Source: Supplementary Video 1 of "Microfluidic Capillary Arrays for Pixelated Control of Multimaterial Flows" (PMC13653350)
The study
The authors 3D-print arrays of capillaries that assign different viscosity-matched fluids to individual "pixels" of a flow cross-section, then focus the flow through a nozzle. They also extrude such flows as soft hydrogel fibres.

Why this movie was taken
It is part of the tests of hollow fibres. No cells or organism are filmed. The sample is a calcium-crosslinked sodium alginate microfibre designed with two lumens. These were templated by a co-flowing polyvinyl alcohol (PVA) solution, a sacrificial material meant to diffuse out through the fibre walls in water. The fibre was primed with dry artists' pigment mixed in deionised water; the pigment is there to show fluid motion, and its colour is not stated. One end of the fibre was raised to apply a hydrostatic pressure difference. Single panel, colour light microscopy; no fluorescent marker. The bar in the frame reads "200 pixel"; no physical scale, frame interval or clock is given.

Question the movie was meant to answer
Does pigmented fluid move in or around the fibre when one end is raised, and if so, where and in which direction?

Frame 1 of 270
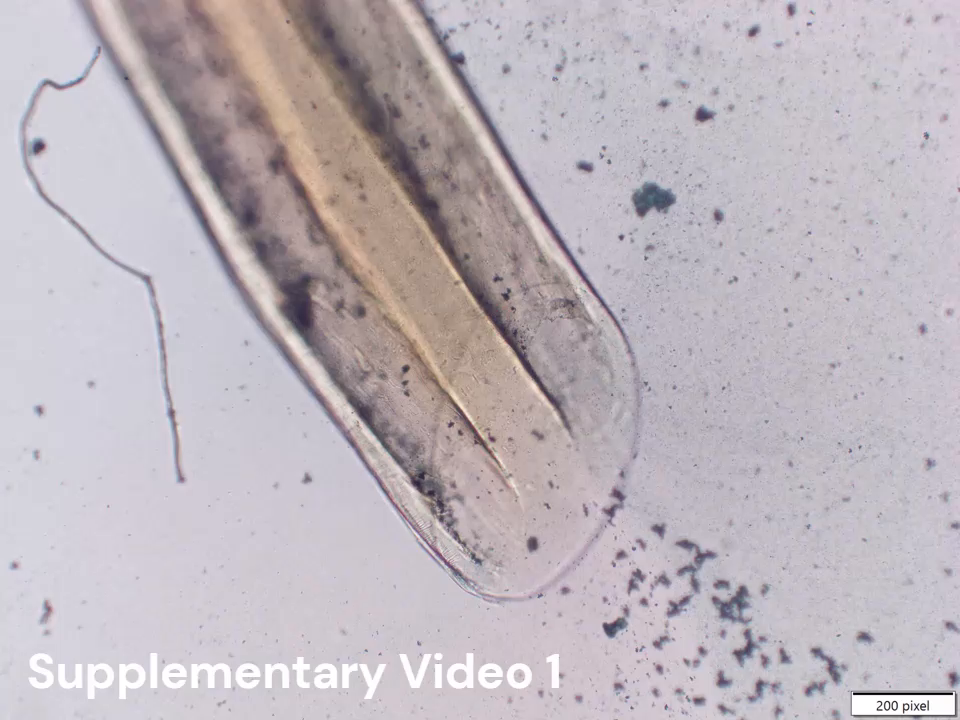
The system is a calcium-alginate gel fibre. Calcium ions bridge neighbouring alginate chains into a water-filled mesh that, in such gels generally, has nanometre-scale pores. Water and small solutes can cross it, and PVA chains should leave slowly, but pigment grains large enough to see here should not. Pigment moving inside the fibre would therefore need an open channel, and raising one end tests this: if a lumen is continuous and open at its end, the pressure difference should push fluid toward the lower end. A plugged or collapsed lumen would hold its grains still.

At this moment the fibre's rounded end lies in a bath, with a clear outer wall enclosing two pigment-laden lanes on either side of a smoother central band. The lanes are probably the two lumens and the band the alginate septum between them, though a single projected view cannot exclude the band being a channel or holding residual PVA. Pigment clumps line the band's edges and the inner wall, so some may be stuck. The band's borders fade before the tip, where the lanes may merge or open. Clumps also lie outside, just beyond the tip; they could have left the fibre or simply settled there. One frame shows where pigment is, not whether it flows.

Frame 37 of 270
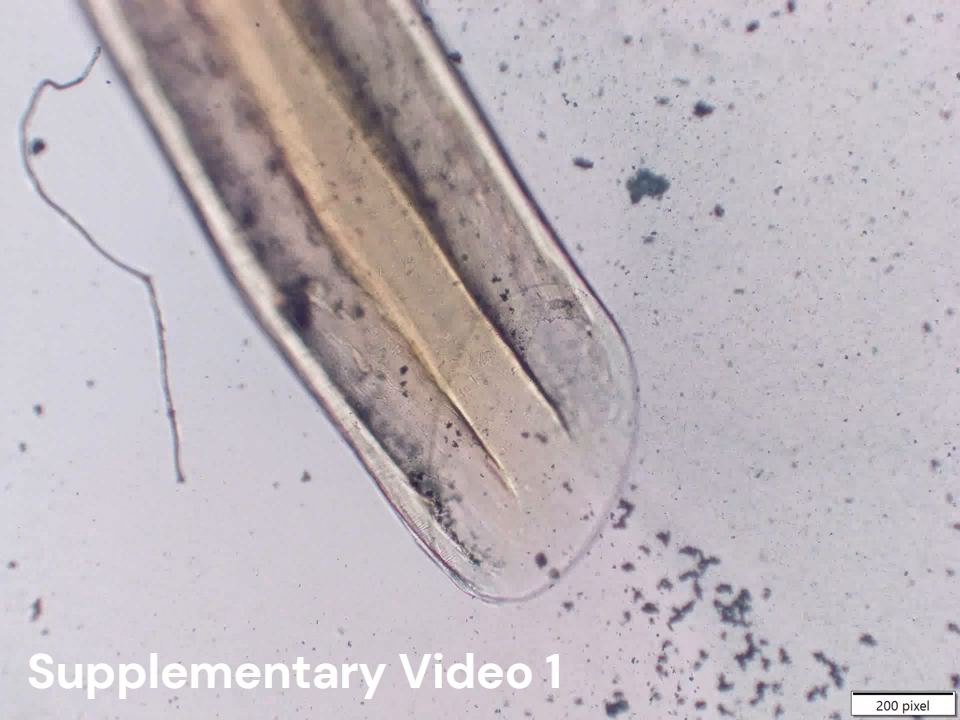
Water is flowing down the strand-side lane and out at the fibre's tip, and it carries pigment along. Around frames 16 to 22 two clumps run along this lane in large, nearly straight steps. On passing the band's end they slow sharply, as a stream does where a channel opens. One then catches up with a larger, creeping grain, passes it and ends just inside the rounded wall. Pressure-driven flow through an open lumen fits this; seepage through the gel mesh should hold such grains back. The dense pigment beside the stream stays put, so it is probably stuck to the gel while water passes. The band lies outside this stream, which favours a septum.

The opposite lane is probably discharging too, because much finer grains fan out into the bath from around its end. They slow with distance, and the outermost streams curl back along the fibre. Small grains also stream across the outline between the two lane ends, and a loose clump outside moves steadily away from the tip. Crossing an outline in projection does not show whether a grain passes through an opening or over the edge.

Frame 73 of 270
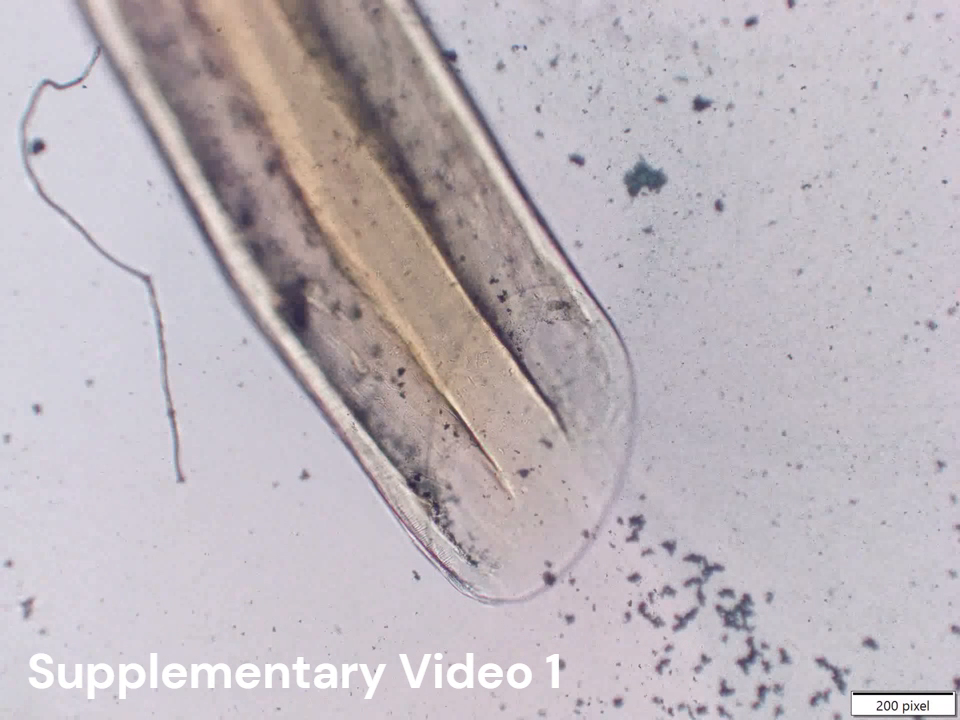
Fluid keeps leaving through both sides of the tip. The faster clump, last just inside the rounded wall, crosses that outline early in the interval and continues into the bath, while the larger grain creeps after it and reaches the rim. The supply is a lumen: a dark grain can be followed down the strand-side lane from about frame 52, covering roughly a fifth of the fibre's width from one picture to the next. It then slows several-fold and crosses over the band's fading tip. Flanking pigment remains lodged.

At the opposite lane, a close pair of grains sits on the rim near frame 43 and moves outward in shrinking steps, within a steady fan of finer grains. This makes a second outlet likely. A small clump also slips off the pile on the strand-side wall and passes over that wall into the bath. It shows no pause, so it probably rides above or below the gel edge.

Grains that merely overlie the fibre look different. Farther up, a few drift slowly across band and lanes alike, against the lane stream, with the bath water curling back along the fibre. The lane grains are many times faster and stay within the lane, which argues that they are inside it.

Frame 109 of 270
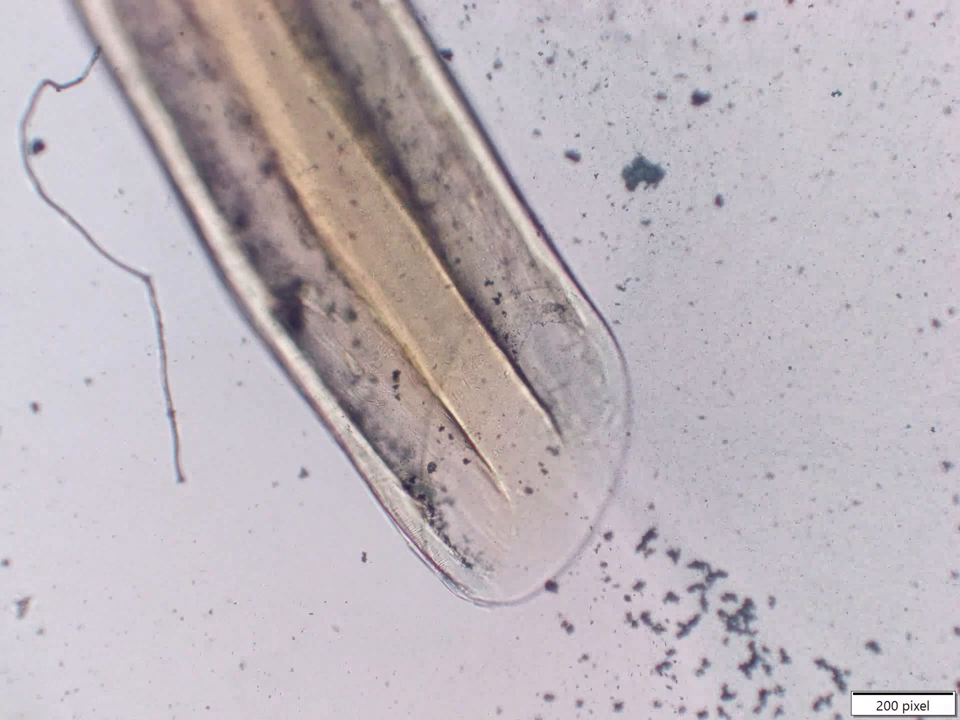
The strand-side lane now delivers a richer supply of pigment, which confirms it as an open lumen. Single grains can be followed over three or four successive pictures as they run down the lane toward the tip. They keep to its middle, while the dense pigment beside them hardly moves and so probably adheres to the gel as water flows past. The grains darken as they approach the tip, probably because they come into focus. The band carries no such stream, as expected of an alginate septum between the lanes.

Once past the band's end the grains slow sharply. One small batch crosses the space there, reaches the rim near frame 100 and lies outside it by the close. The large rim grain barely advances and is perhaps snagged.

In the bath, the clump that left the strand-side wall glides away sideways. Fine grains keep fanning out from the opposite lane's end at almost the same speed as before, and the outer ones turn back along the fibre. The spread thus comes from two neighbouring outlets rather than one, probably both driven by the raised end.

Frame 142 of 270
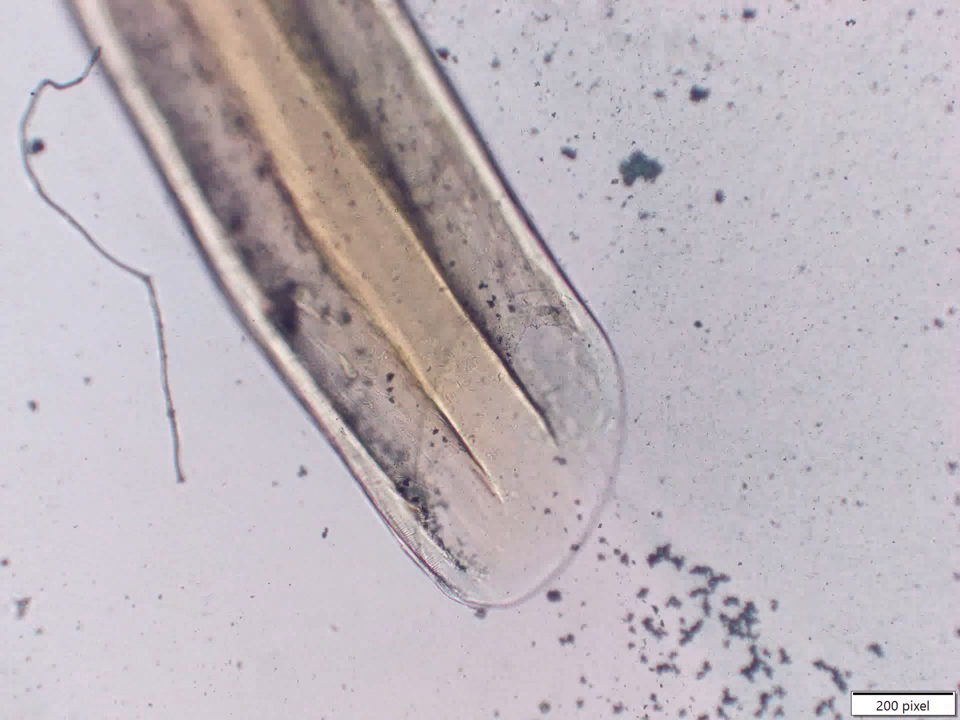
Both lanes keep draining. On the strand side a grain is followed down the lane between about frames 118 and 127, and others pass the band's end and cross the space beyond. They do not share one exit: most turn toward the middle of the rounded rim, while one grain takes a path close to the strand-side corner and is just outside the outline by the close. The stream therefore spreads as it leaves the lumen, which suggests a wide, perhaps obliquely cut mouth rather than a small hole.

The large grain that seemed snagged has come loose and creeps to just outside the rim. Its slowness beside faster neighbours suggests that it drags on a surface.

At the opposite lane, a dark grain appears just outside the wall near frame 133. It moves outward in steps that shrink by about half, as expected of a jet spreading into still water. Specks on the lower band and dense lane pigment keep their places apart from the fibre's slight sideways drift, which fits pigment attached to gel. In the bath, the clump nearest the tip and the one on the strand's side keep gliding away.

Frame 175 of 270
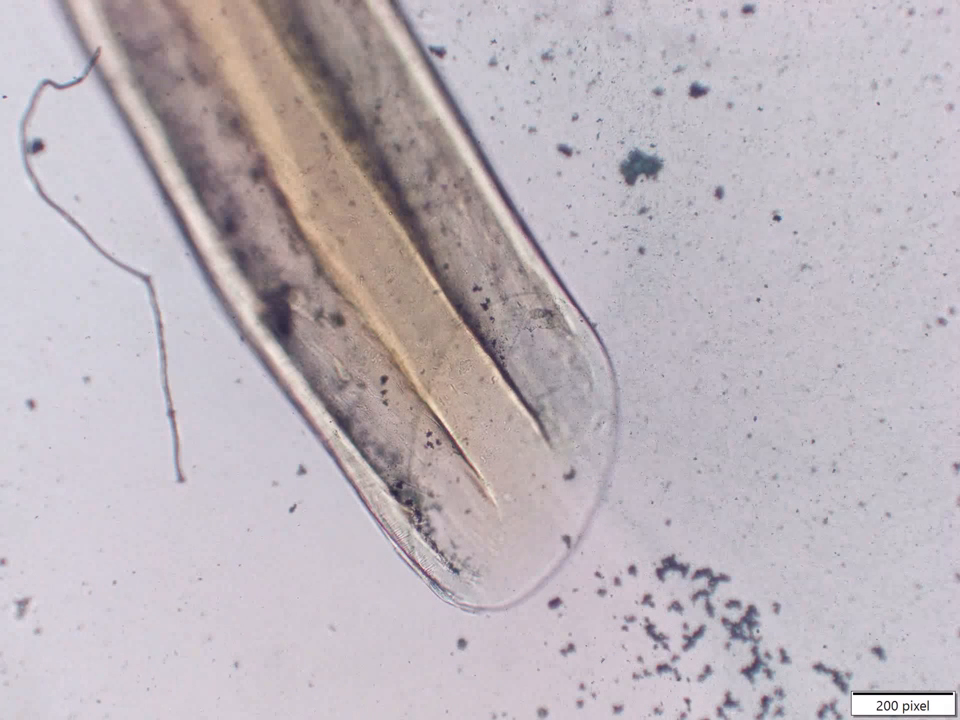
The two lanes can now each be seen carrying a grain out of the fibre. One dark grain runs down the strand-side lane around frames 151 to 157. It slows at the band's end, crosses the clear space in even steps and reaches the rim at the close. In the opposite lane, a grain lies inside the lane at the start, then within the rounded outline at its end, then on the wall near frame 148, and by frame 151 it is outside. It then turns back along the fibre with the surrounding water. This makes two conducting lumens much more likely than one. The second grain passes over the side wall in projection, so that lumen probably opens on the fibre's face, as an oblique cut would leave it.

Few new grains come down the strand-side lane from about frames 160 to 169, but more arrive before the close. Fine grains keep fanning out at the same speed, so this is a gap in pigment supply rather than in flow. The grain that left the opposite side earlier is still the fastest large bath grain, as expected if it rides that lane's outflow.

Dense lane pigment shifts sideways only with the whole fibre. The large freed grain creeps slightly farther out.

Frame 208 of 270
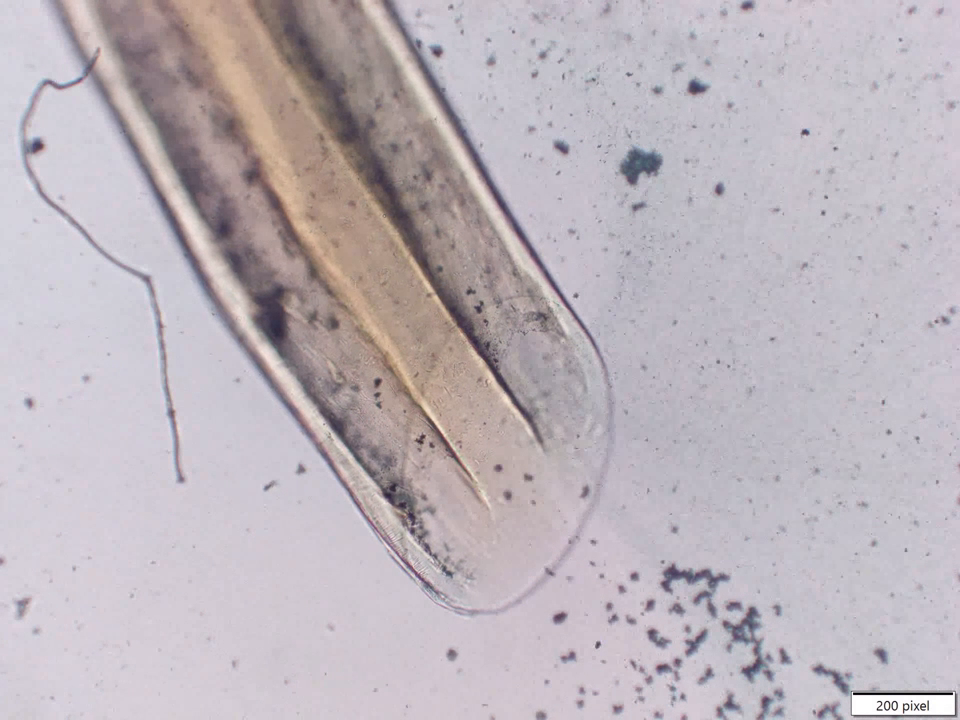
The pigment supply picks up again along the strand-side lane while the outflow itself continues. Several grains are followed down the lane over three to five successive pictures, for instance from about frame 187 to 199. They then cross the band's tapering tip and slow in the space beyond; by the close several are strung out there toward the rim. The grain that had reached the rim crosses it within the first few pictures and moves on into the bath, so it was not lodged. Grains in the lane do not all move equally fast. That is expected in pressure-driven channel flow, where water is fastest in the middle and slowest at the walls.

Dense pigment in both lanes and the specks on the lower band still move only with the fibre's slight sideways drift, so they stay attached to the gel beside the stream.

At the opposite lane, fine grains continue to fan outward at a nearly constant speed. The distant large grain there again outruns the freed grain near the rim, which lies at the edge of the stream and creeps. The driving pressure has probably changed little.

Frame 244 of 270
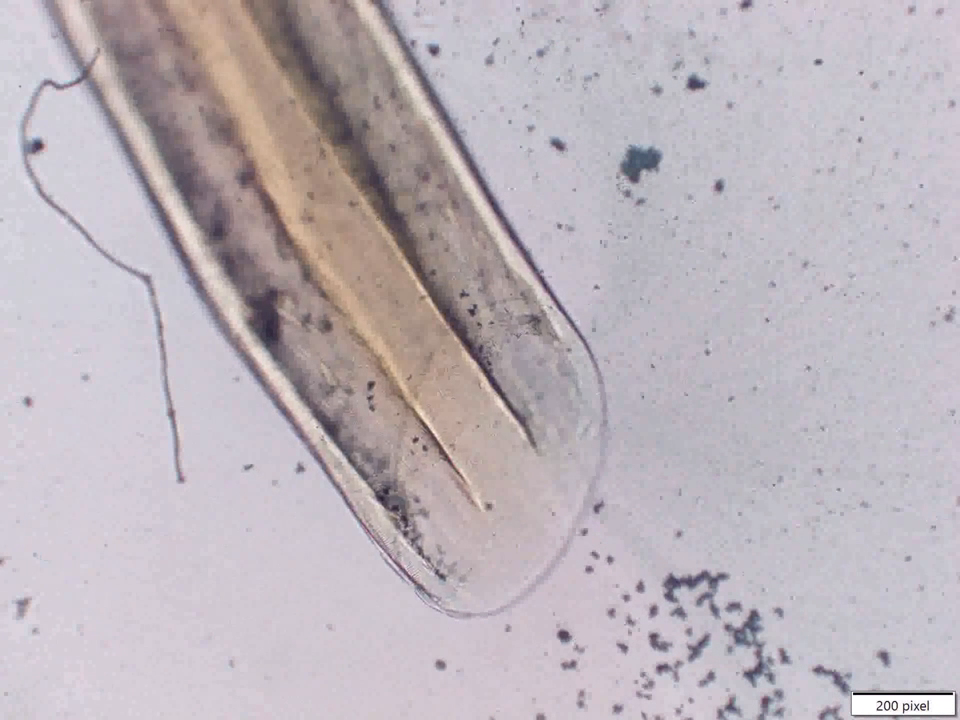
The strand-side outlet is emptying a small batch of grains while one last dark grain comes down the lane behind them. The grains strung out beyond the band's end advance step by step, bunch near the rim and end up just outside it, leaving that space almost empty. Their travel far exceeds the fibre's slight sideways drift. They still lie close to the rim at the end, consistent with the stream slowing as it spreads.

The follower is traced from well up the lane near frame 226, past the clusters lodged in it, to the band's strand-side tip at the close. It starts with steps of about a third of the fibre's width between pictures and slows before it leaves the lane. This again shows that the open route is the lumen and that the pigment clusters do not block it. Few other large grains accompany it, so the supply of visible pigment is becoming sparse.

At the opposite lane, single grains still move out beyond the wall and fine ones fan into the bath, so that lumen probably remains open too. The freed large grain creeps outward at the margin of the strand-side stream.

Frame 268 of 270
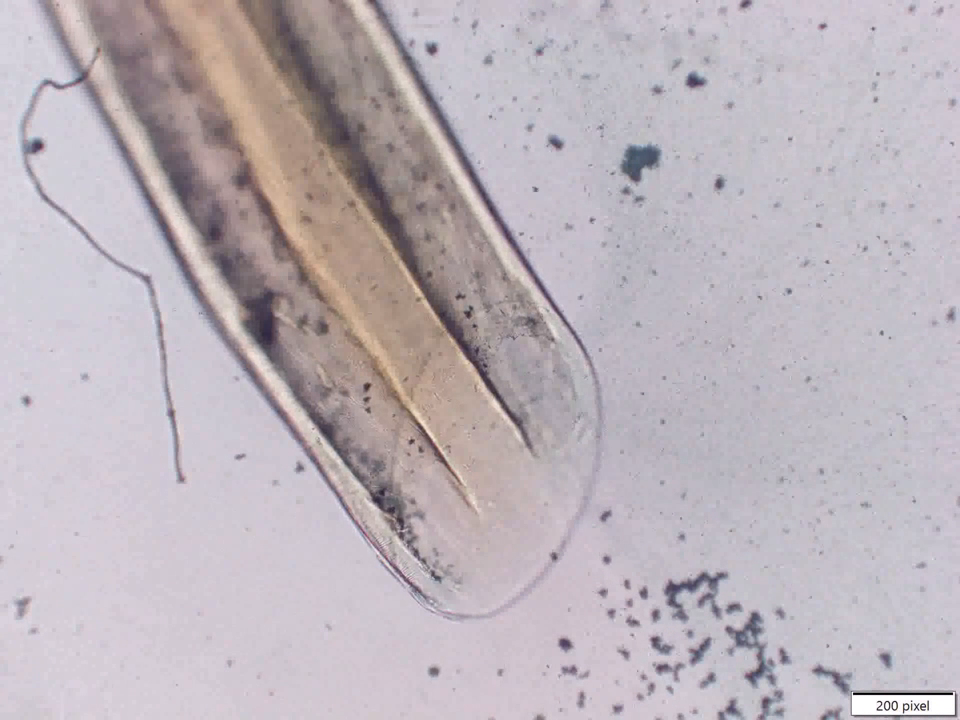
Water is still draining from both lanes as the movie ends. The grain that came down the strand-side lane leaves the band's end, crosses the clear space in shortening steps and reaches the rim. The fibre drifts slightly to the strand side while the grain moves the other way, so gel movement cannot account for this. No other large grain follows it into that space. This points to a sparse pigment supply, because fine grains continue to fan out from the opposite lane at close to their earlier speed.

The batch released just before spreads slowly into the bath, as expected where the stream widens. Clusters in both lanes and specks on the lower band stay attached to the gel.

Overall, grains run down the strand-side lane, slow at its mouth and pass into the bath. The opposite lane feeds a second stream, seen mainly as a fan of fine grains and in one grain that left the lane. Two conducting lumens are therefore well supported, with the band as the septum between them. The raised end is the likely driver, but without a level-fibre control the pressure link is inferred.

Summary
The fibre is a calcium-crosslinked alginate gel. Its mesh passes water but should hold back visible grains (reported alginate pores are about 5 to 200 nanometres [PMC12355097]), so moving grains trace open routes. No clock is given, so times are frame numbers; each picture is held for three frames.

Two pigment-laden lanes flank a central band. From the start, grains run down the strand-side lane, slow several-fold past the band's end and cross the rim into the bath. Finer grains fan out from the opposite lane's end throughout. A grain is followed down the strand-side lane at frames 52–73, others at 91–109 and 118–127, and one all the way from lane to rim at 151–175. At 142–151 a grain leaves the opposite lane. The strand-side supply pauses near 160–169, recovers by 208, and is sparse after about 244, when one last grain travels to the rim by 268.

The bath fan keeps nearly the same speed throughout, perhaps falling by a tenth at the end. Changes in grain number therefore mostly reflect pigment supply rather than flow. Dense lane pigment stays attached to the gel and shifts only as the fibre drifts toward the strand. The band carries no stream and is best read as the alginate septum.

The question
Yes. Pigmented fluid moves inside the fibre, along the strand-side lane toward the tip, then out into the bath. The opposite lane also discharges: fine grains radiate from its end, and one grain is seen in the lane, at its end, on the wall and outside. Fine grains inside that lane are too fast and faint to match one by one, so its flow rests on the outflow and on this single passage. Two conducting lumens are well supported.

Around the fibre, the two outflows spread forward and their edges curl back along both sides. Slow bath grains also drift over or under the gel, but they ignore the lane borders, unlike the fast grains confined to the lane. Whether grains leave through the rim itself or over an obliquely opened end cannot be told from one projection. The raised end and a level control are not filmed, so pressure as the cause is inferred.

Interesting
1. Dense pigment stays put in the strand-side lane while loose grains stream past it. The lumen is therefore not stagnant there; the retained pigment probably adheres to alginate or residual PVA, or lies in slow water at the wall. Fresh fluorescent beads, with and without longer PVA washout, could separate these.

2. Rounded outlines lie at the ends of both lanes. Strand-side grains slow sharply near one, and the dense field of fine moving specks begins at the other. They are probably obliquely cut lumen mouths, though folds are not excluded. Optical sections of a dye-filled fibre would show which.

3. The fibre hardly moves at first, then drifts steadily toward the strand by about an eighth of its width, while the strand stays in place, so stage movement is unlikely. A large bath clump beside the fibre does the reverse, moving most before about frame 73 and slowing afterwards. The two probably do not share one simple driver; elastic relaxation, outflow recoil or handling could move the fibre, and the clump could have settled. The movements are clear, the causes are guesses. Stepping the height up, down and to zero while tracking the fibre and beads at several depths would test them.

